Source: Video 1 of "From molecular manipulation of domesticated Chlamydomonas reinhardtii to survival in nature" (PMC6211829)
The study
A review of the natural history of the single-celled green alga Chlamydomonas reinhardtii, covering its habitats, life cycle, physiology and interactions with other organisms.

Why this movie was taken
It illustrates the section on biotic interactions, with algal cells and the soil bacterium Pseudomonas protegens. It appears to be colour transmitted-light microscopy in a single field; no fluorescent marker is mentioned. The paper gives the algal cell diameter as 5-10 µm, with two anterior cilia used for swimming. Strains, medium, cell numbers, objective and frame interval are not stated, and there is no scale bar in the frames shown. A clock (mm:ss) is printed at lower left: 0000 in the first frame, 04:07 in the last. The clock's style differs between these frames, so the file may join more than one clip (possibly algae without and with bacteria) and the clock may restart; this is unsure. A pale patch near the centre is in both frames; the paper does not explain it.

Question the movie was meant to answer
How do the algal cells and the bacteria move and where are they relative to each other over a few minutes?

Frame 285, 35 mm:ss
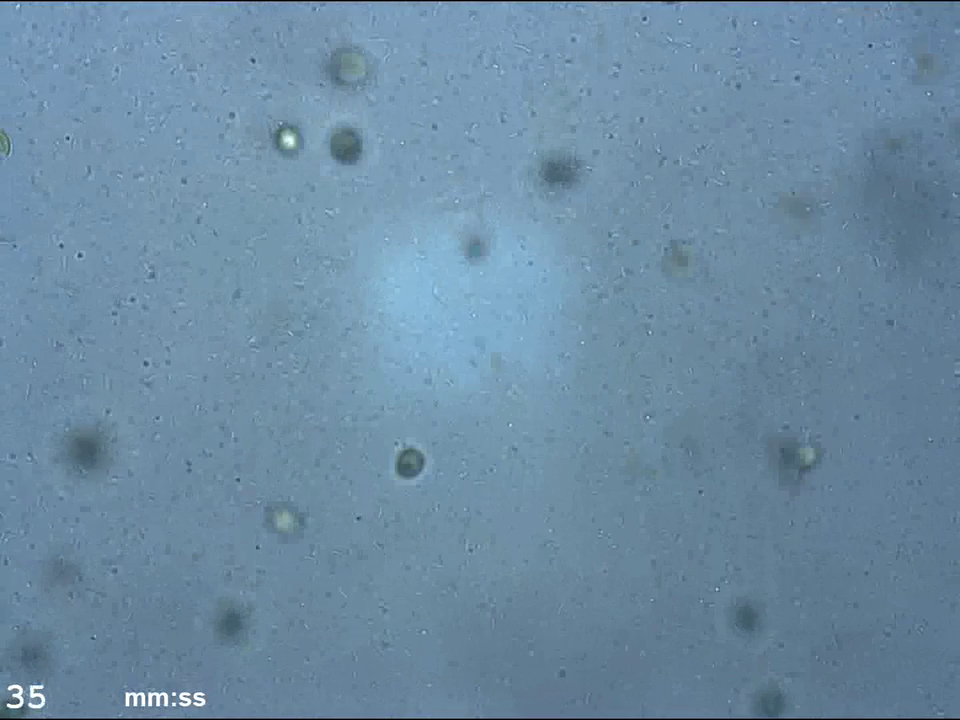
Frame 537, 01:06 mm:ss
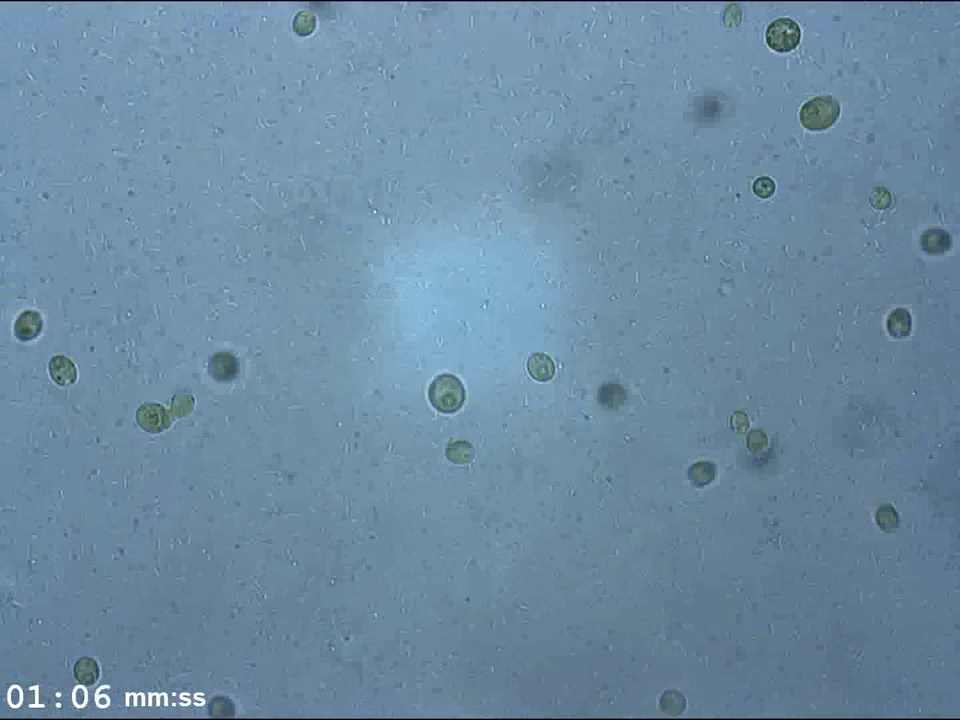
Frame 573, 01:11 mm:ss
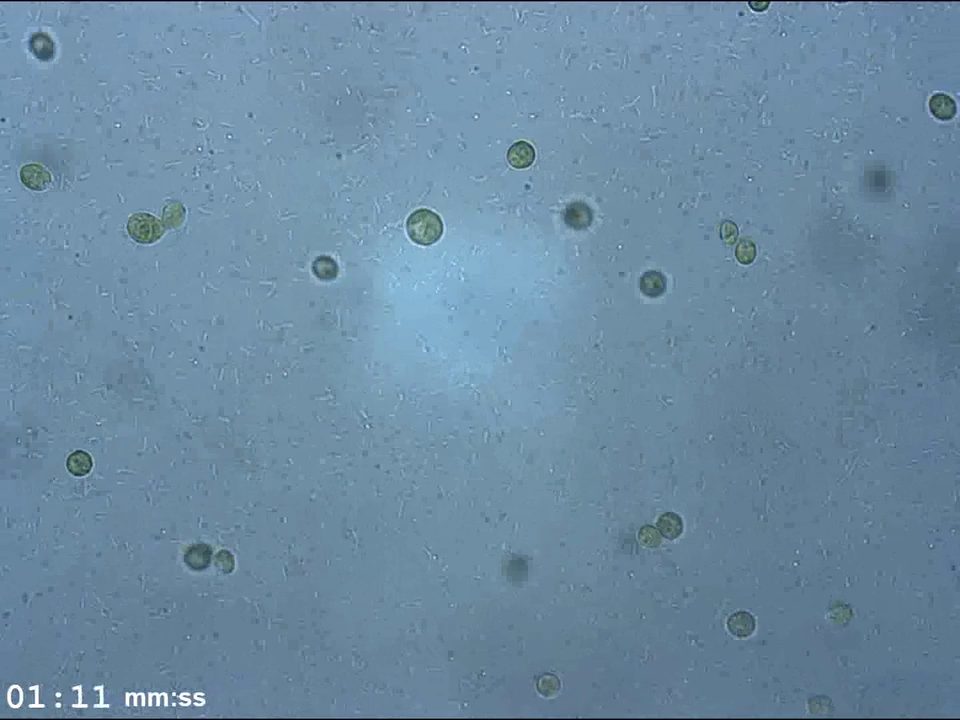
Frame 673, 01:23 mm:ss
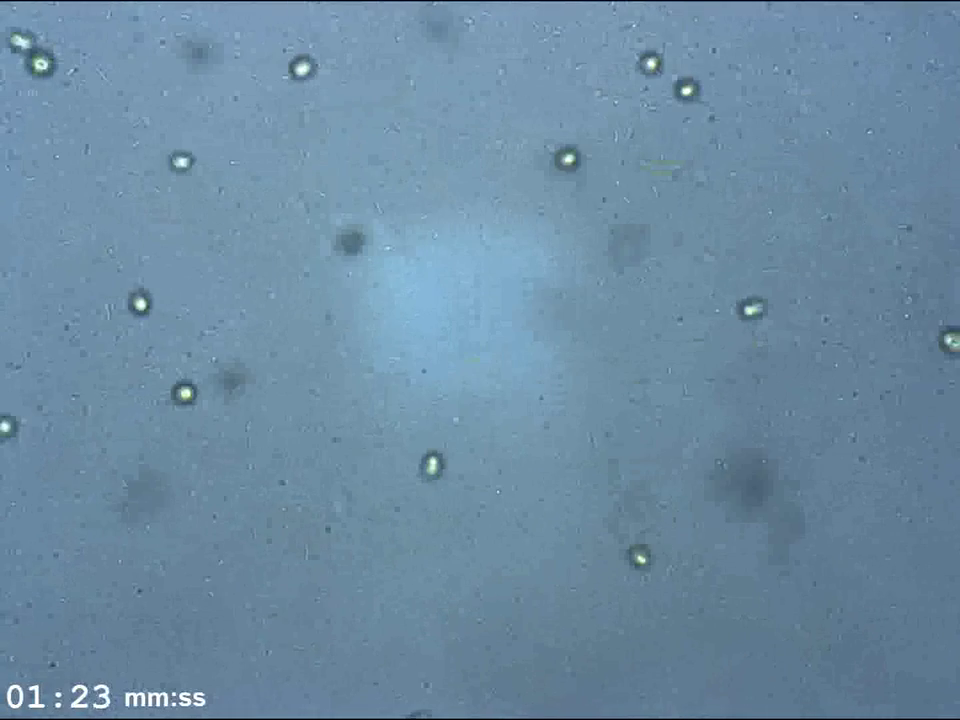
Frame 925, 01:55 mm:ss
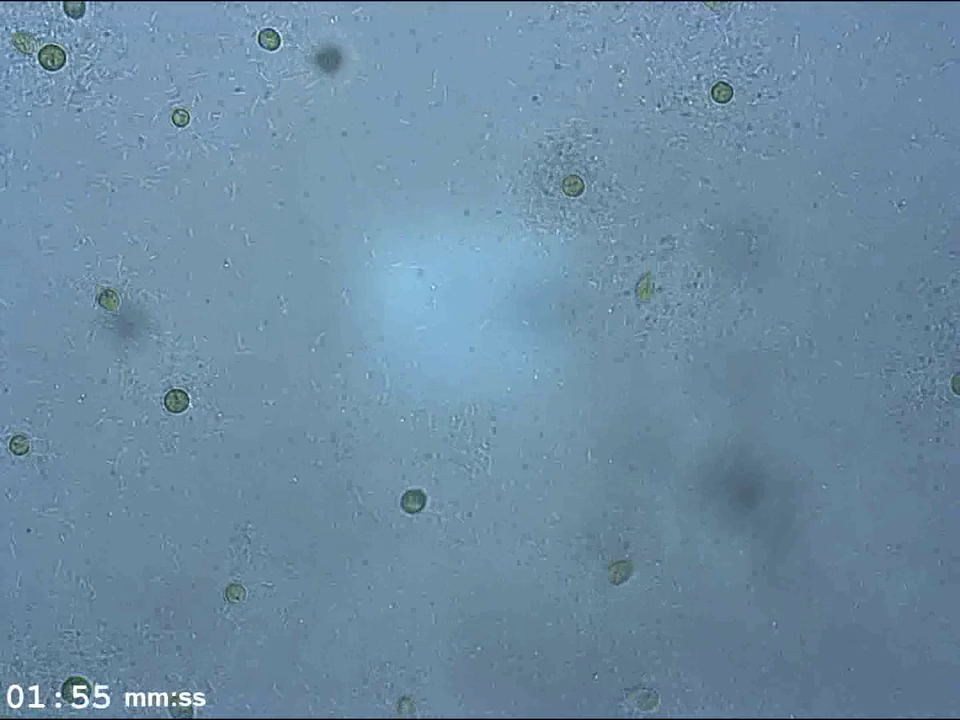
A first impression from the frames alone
Algae stop effective swimming before any bacterial crowd is visible. Seen: with rods spread evenly at 01:06-01:11, most sharply focused algae already hold their places. Rod clouds are first readable from about 01:34-01:38. Known from other work: orfamide A alone stops these algae within tens of seconds. Inference: product dissolved in the whole suspension may be enough, so crowding would be a consequence of immobility (a still alga keeps a stable gradient) rather than its cause. Limits: the area changes at about 01:22, focus hides rods for several seconds, and algae may simply settle on glass.

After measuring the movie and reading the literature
Algae stop swimming before bacteria visibly crowd them
In this one recording about half of the sharply focused algae already hold still at 1:00-1:22 while the bacteria around them are close to evenly spread, and bacterial clouds are seen only later and in a different area; the original authors already described this order.

First the limits. No alga is followed from stopping to crowding: the field changes at 1:05-1:07 and 1:22, and algal positions could not be matched across either. There is one movie and no injection of plain medium, cell-free supernatant or mutant bacteria. Cause is therefore untested.

What is seen is an order between fields. Because every third kept frame is a repeat, I used unique frames about 0.75 s apart. Before the bacteria arrive, 7-10% of sharply focused algae are re-found in place, close to chance. Bacteria enter from about 19 s. The figure is 12-32% from 22 to 60 s, about 50% from 1:00 to 1:22, and 73% late in the movie. Over 2.2 s only 20-35% pass at 1:00-1:22, so "most" is too strong.

Rods at that time are nearly even. At 1:08-1:15, 0 of 5 long-held algae exceed the random 95% limit; at 1:15-1:22, 1 of 11; late, 8 of 10. Tested by frame, enrichment passes its limit in 1 of 16 frames at 68-82 s, then in 6 of 6 at 83-89 s, although algae are similarly out of focus there. Against this, a weak rise to 1.09-1.23 precedes the 1:22 move, so a small early excess is possible. The first reader's onset at 1:34 is wrong: the new area is already enriched 1.75-fold at 1:23, and when its clouds began is unknown.

Later, rods are denser at held than at moving algae (2.37 against 1.42 at 99-124 s). This link does not give direction: still algae may collect rods, rods may stop algae, or moving algae may lie outside the rod plane.

The best inference is product already dissolved in the overnight culture. Aiyar 2017 stopped algae in 30-40 s with orfamide A, but not with methanol. The same paper links the calcium response to a critical number of surrounding bacteria, and its orfamide mutant still gives a signal. Settling on glass and injection shock remain possible.

The eLife review says only that bacteria surround and immobilize algae; its three figures do not show the experiment. Aiyar 2017, describing very probably this recording, says bacteria start to surround algae "that already appear to be immobilized". A 2024 paper suggests that motile algae would be circled less. The finding is known; only the counts and the warning about changed fields are added.

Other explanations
1. Focal-plane choice and settling on glass (about 0.2 as main cause of the still count): sharp cells at 1:00-1:22 share a plane while blurred cells change position. Against: before injection sharp cells were re-found at only 0.07-0.10, but in a plane that may differ.
2. Injection flow, dilution or LB shock (about 0.15): flow is seen from about 19 s. Against: methanol did not stop algae, but that is not LB under a coverslip, so this rival is untested.
3. Early local crowding or contact (about 0.15): pre-move enrichment 1.09-1.23. Against: 0 of 5 and 1 of 11 held algae above the random limit; small numbers could miss a weak or brief excess.
4. Clouds form with time whatever the algae do: not excluded, since stillness, elapsed time and area change together.

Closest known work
Nearest: PMC5701020 (Aiyar 2017; opened, passages read; its figures and movies were not available to open). Its Supplementary Movie 1 is very probably this recording (same authors; bacteria added after 19 s, as here). It states: "Within only 1.5 min, the bacteria start to surround the algal cells that already appear to be immobilized." Same: order and toxin explanation. Left as new: only counts of stillness and rod density, and the caution about changes of field.
PMC11009677 (opened, passages read): orfamide A acts in about 1 min; its breakdown keeps algae motile, and the authors hypothesise that circling by bacteria is thereby reduced. Close to "stillness favours crowding", as a hypothesis.
PMC10974524 (opened, passages read): review; lists orfamide A as the strongest immobiliser; the passages read do not treat the order of stopping and crowding.
PMC7358129, PMC5068960 (search abstracts only): chemically or genetically studied deflagellation; no P. protegens crowding.

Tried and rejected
Checks returned no output and were redone. Motility over all kept frames was inflated by repeated frames; replaced by a check. Rod ratio in bacteria-free frames is undefined (far count near zero) and unused. The 1.21 ratio at 37-45 s did not stand out against shifted positions. Matching algae across the moves failed. Fixed-field tracking, medium, supernatant and mutant controls could not be run.

